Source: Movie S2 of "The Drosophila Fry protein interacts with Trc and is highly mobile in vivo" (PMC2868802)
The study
The authors build a transgene encoding the very large Furry (Fry) protein, with a Myc tag at one end and GFP at the other, and use it to study Fry in living Drosophila cells. Fry works with the kinase Tricornered in shaping bristles, wing hairs and the dendrites of dendritic arborization (da) sensory neurons.

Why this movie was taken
It is one of the FRAP (fluorescence recovery after photobleaching) experiments, here on a da neuron in a living white prepupa. A laser bleaches the GFP in a distal part of a dendrite, and the cell is then filmed by confocal microscopy. Green is Myc-Fry-GFP, driven in da neurons by ppk-GAL4. The stated genotype also carries a red membrane marker (mCD8-RFP), but only green is seen in the frames. Single panel, 20 frames. The methods give about 3 s per time point, but a related figure uses 33.5 s, so the interval here is uncertain. No clock or scale bar is visible; it is not stated whether the first frame precedes the bleach.

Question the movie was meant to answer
What happens to Fry-GFP signal in a bleached stretch of dendrite over time, and what does this say about whether the protein moves?

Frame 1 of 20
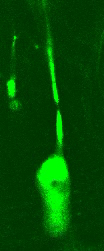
A sensory da neuron sits in the body wall of a living white prepupa, its swollen cell body giving rise to one straight primary dendrite. ppk-GAL4, normally active in class IV da neurons, drives Myc-Fry-GFP here, so the signal reports where this several-hundred-kilodalton protein has accumulated. It saturates the part of the soma facing the dendrite, is weaker in the rest, and spares a small dark pocket between the two that is probably an organelle excluding it; it also extends well into the dendrite. Fry therefore reaches the arbor, where, from genetic work, it acts with Tricornered kinase to control branching and tiling between neighbouring dendrites.

All of that Fry must be supplied from somewhere, most likely by synthesis in the soma followed by diffusion or motor-driven transport. Bleaching destroys the GFP's fluorescence but leaves the protein in place, so any returning signal must come mainly from unbleached Fry moving in; a tethered pool would leave the stretch dark.

At this moment Fry is bright in two dendritic stretches separated by a narrow point where almost no signal remains, and it fades distally. Either could reflect bleaching, but a thin neck or a dendrite leaving the focal plane would look the same, so I cannot yet say whether the bleach has happened. The separate labelled structure beside the dendrite, perhaps part of another neuron, may serve as an unbleached comparison.

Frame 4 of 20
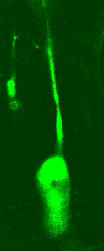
Myc-Fry-GFP is spreading into the dim point between the two bright dendritic stretches, rising from about an eighth to two fifths of the flanking signal. The edges of the gap, first the one facing the soma, fill before its centre, which is what molecules moving in from outside would do; GFP recovering in place should brighten everywhere at once. This favours the gap being a freshly bleached spot, so the bleach probably preceded the first frame; a permanently thin neck would not fill, though a slight focus shift could contribute.

Meanwhile the adjoining distal stretch loses roughly an eighth of its signal, in total about as much as the gap gains, while the stretch nearer the soma loses almost none, although its saturation could hide a loss. Dendritic Fry close to the gap is therefore probably the source, with unbleached molecules mixing with bleached ones along the shaft. The comparison is not clean, however: the neighbouring structure's bright body is nearly steady, but its thin process has already lost about a quarter of its signal, so imaging-laser bleaching or a focus change may be taking part of the distal signal too.

At least some Fry must then be mobile rather than firmly tethered. Signal at both edges of the gap cannot separate diffusion from motor-driven transport, and the faint distal dendrite shows no gain.

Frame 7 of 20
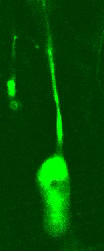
Fry is still entering the gap, but much more slowly, and the distal stretch beside it is now losing far more Myc-Fry-GFP than the gap takes up. The former gap carries an almost unbroken thread of signal at about half the level of its flanks, its centre having caught up with its edges. Slower filling is expected as the concentration difference falls. The distal stretch, however, drops by a further fifth or so, several times the amount gained in the gap, so local mixing cannot be the whole cause.

The dimming is also seen where no exchange with the gap is possible: the separate neighbouring structure fades in its thin process and slightly in its body. Bleaching by the imaging laser or a slow focus change is therefore probably acting on all the labelled cells, and thin processes, with little spare fluorescent Fry, would show it most.

The short dim segment where the dendrite leaves the soma also loses about a fifth of its signal beside a saturated cell body. It is not being topped up visibly, but a thin neck drifting out of focus would look the same. The unsaturated part of the soma is almost unchanged over this interval. The faint distal dendrite still shows no gain.

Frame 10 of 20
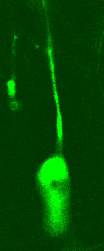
Fry's net entry into the gap has stopped, while Myc-Fry-GFP goes on fading through the rest of the dendrite. The former gap keeps a continuous thread at a little over half the level of its flanks and gains no further. The distal stretch beside it loses about another tenth, the soma-side stretch narrows, and the dendrite's base fades by roughly a sixth. The gap is therefore level against surroundings that are falling, which is not the same as an undisturbed steady state: continued entry of Fry may be balancing the general loss.

The general loss now includes the cell body. The unsaturated part of the soma, far from the gap, dims by several per cent, and the neighbouring structure fades in its thin process, its body and its rounded part. A separate structure cannot be losing Fry into this dendrite, so mild bleaching by the imaging laser or a focus drift is the likeliest cause. The remaining unevenness of the shaft could reflect its calibre or focus, an immobile fraction, or slow supply over longer distances; the faint distal dendrite still gains nothing.

The dark pocket in the soma stays dark and in place, supporting a compartment that excludes Fry rather than a passing local shortage.

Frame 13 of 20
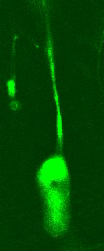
Fry's signal is not steady along the dendrite: the former gap holds its level while the distal stretch beside it loses about another sixth and the soma-side stretch keeps narrowing. As a result the gap, almost empty at the start, now carries more than four fifths of the signal of the distal stretch next to it. Part of that levelling comes from Fry having entered the gap, but in this interval it comes entirely from the distal stretch fading, since the gap itself gains nothing.

Holding level while both neighbours fade could mean that mobile Fry is still being supplied to the gap at about the rate it is lost, or that the gap is simply affected less. The level reached does not by itself reveal an immobile fraction, because the unbleached source in a narrow dendrite is limited and dendritic calibre also sets the brightness.

The neighbouring structure continues to dim, so imaging-laser bleaching or a focus drift probably still acts on everything. The unsaturated part of the soma changes little over this interval, and the dendrite's base loses only a little more. The faint distal dendrite shows no gain that would mark Fry moving outward.

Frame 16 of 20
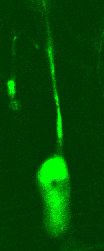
The former gap has now joined the general dimming. Its thread of Myc-Fry-GFP stays continuous but loses about a tenth of its signal, while the distal stretch beside it loses roughly a sixth and falls to almost the same level as the gap. That matters for the cause: Fry exchanging between the two would make the gap gain what its neighbour loses, so loss in both points to something acting on the dendrite as a whole. The neighbouring structure's thin process and body fade too, which fits mild bleaching by the imaging laser or a focus drift. Focus probably plays some part, because a faint fibre at the edge of the field has become slightly easier to see while everything else has dimmed, and bleaching alone cannot brighten anything.

The faint distal dendrite again gains nothing and its nearer part loses signal, so there is no sign of a front of Fry advancing outward. Directed transport of a small fraction could still go unseen. In the soma the unsaturated part declines only slightly and the dark pocket persists; saturation hides the rest.

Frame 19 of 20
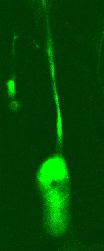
Fry in the former gap and in the distal stretch beside it did not visibly change over this interval, and the two are now about equally bright, so no concentration step is left between them to drive further exchange. The stretch on the soma side remains about twice as bright as the gap; a thicker shaft, slow supply or some anchored Fry could each maintain that difference.

Slow dimming continues elsewhere: the farther part of the bright distal dendrite, the soma-side stretch, the unsaturated part of the soma and the neighbouring structure's body each lose a few per cent or more. Leakage of Fry into the longer arbor could contribute in the dendrite but cannot dim a separate structure, so laser bleaching or focus drift remains the better explanation. Most of the filling of the gap happened in the first few frames, whereas the fading has gone on throughout.

This supports at least part of the Fry pool moving within the dendrite, provided the gap was the bleached spot. How freely it moves depends on the uncertain interval: refilling over roughly ten seconds would suit diffusion of a very large protein across a short gap, whereas a few minutes would suggest hindrance or binding.

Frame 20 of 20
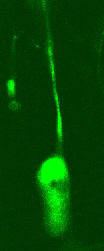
Fry's distribution along the gap and the adjoining distal stretch shows no reliable change between these last two frames, but the labelled cells dim slightly together: the soma-side stretch, the unsaturated part of the soma and, most clearly, the neighbouring structure each lose several per cent. A loss shared by separate structures in one step suggests a small shift of focus more than a movement of Fry, though one frame is too little to be sure.

The movie therefore ends with the former gap and its distal neighbour level, in a dendrite that is dimmer overall than at the start. If the gap was the bleached spot, its early filling shows that some Fry moves within the dendrite instead of being wholly anchored to membrane or cytoskeleton. Such a mobile pool could in principle help carry Fry to the growing branches where it works with Tricornered, but no advance into the faint distal dendrite is seen here. Local exchange between adjoining stretches is enough to explain the filling, though not the later dimming; neither motor-driven transport nor resupply from the soma is demonstrated, and the size of any immobile fraction remains unknown.

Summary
Fry is a very large protein that works with Tricornered kinase to shape dendrites, so it has to be distributed from its likely site of synthesis, the soma, into the arbor. Here Myc-Fry-GFP is strong in the soma and extends along one primary dendrite of a da neuron. In frame 1 a narrow gap with about an eighth of the flanking signal, probably the bleached spot, splits the dendritic Fry into two bright stretches. Signal enters from the edges and reaches two fifths of the flanks by frame 4 (about 9 s at 3 s per frame, or 1.7 min at 33.5 s) and about half by frame 7 (18 s or 3.4 min), then gains no more. Over the first three intervals the distal neighbour loses about as much as the gap gains, as expected if mobile Fry mixes locally. Fry's signal never settles to a plateau elsewhere: by frame 20 (57 s or 10.6 min) the adjoining distal stretch has lost more than half its signal, the soma-side stretch about 30%, the unsaturated part of the soma about a fifth, and the separate neighbouring structure a third of its body signal and two thirds of its thin process. Imaging-laser bleaching, probably with a slow focus change, therefore contributes throughout. The faint distal dendrite shows no gain.

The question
Partly answered. Signal returns to the gap between frames 1 and 7, mostly by frame 4, edges before centre. This supports at least some Fry moving along the dendrite, probably by local exchange from both sides; recovery of GFP in place should not show that order. The later match between gap and distal stretch arises mainly because the distal stretch fades, so it is not evidence of complete recovery. In the same study's bristle movie, a dark band present in the first frame likewise fills while Fry beside it falls, which favours reading frame 1 here as already bleached. Doubts remain: no pre-bleach frame is identifiable, and the gap lies fairly close to the soma although the bleach is described as distal. If the faint distal dendrite was bleached instead, the movie shows no recovery there. The uncertain interval, saturation, general dimming and unknown calibre prevent estimating speed or immobile fraction, or separating diffusion from motor transport.

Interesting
1. The neighbouring structure comprises a bright body, a thin process and a ring-like rounded body, with signal at the rim. It could be a fragmenting neurite or a swelling whose centre excludes Fry. In other work, class IV dendrites show local thinnings by 5 h after puparium formation and are severed later (PMC9856751), so pruning would be early in a white prepupa; I see only fading, no fragmentation. Low confidence. Longer filming with a membrane marker and a caspase reporter would test this.

2. A dark pocket persists in the soma throughout, between its saturated and dimmer parts, with steady contrast while the soma dims. The pocket is clear; its identity, perhaps a vacuole or other organelle, is a guess. Nuclear, Golgi and lysosomal markers in unsaturated z-stacks would identify it.

3. The dendrite's base loses about 60% of its signal beside a still-saturated soma. Free supply from the soma should have buffered it, so a thin neck drifting out of focus is likeliest; a zone that restricts Fry's entry, bleached by imaging and poorly refilled, is the alternative. Confidence in a barrier is low. Dividing Fry signal by a cytosolic volume marker, then bleaching the whole dendrite and comparing Fry-GFP with free GFP, would distinguish these.

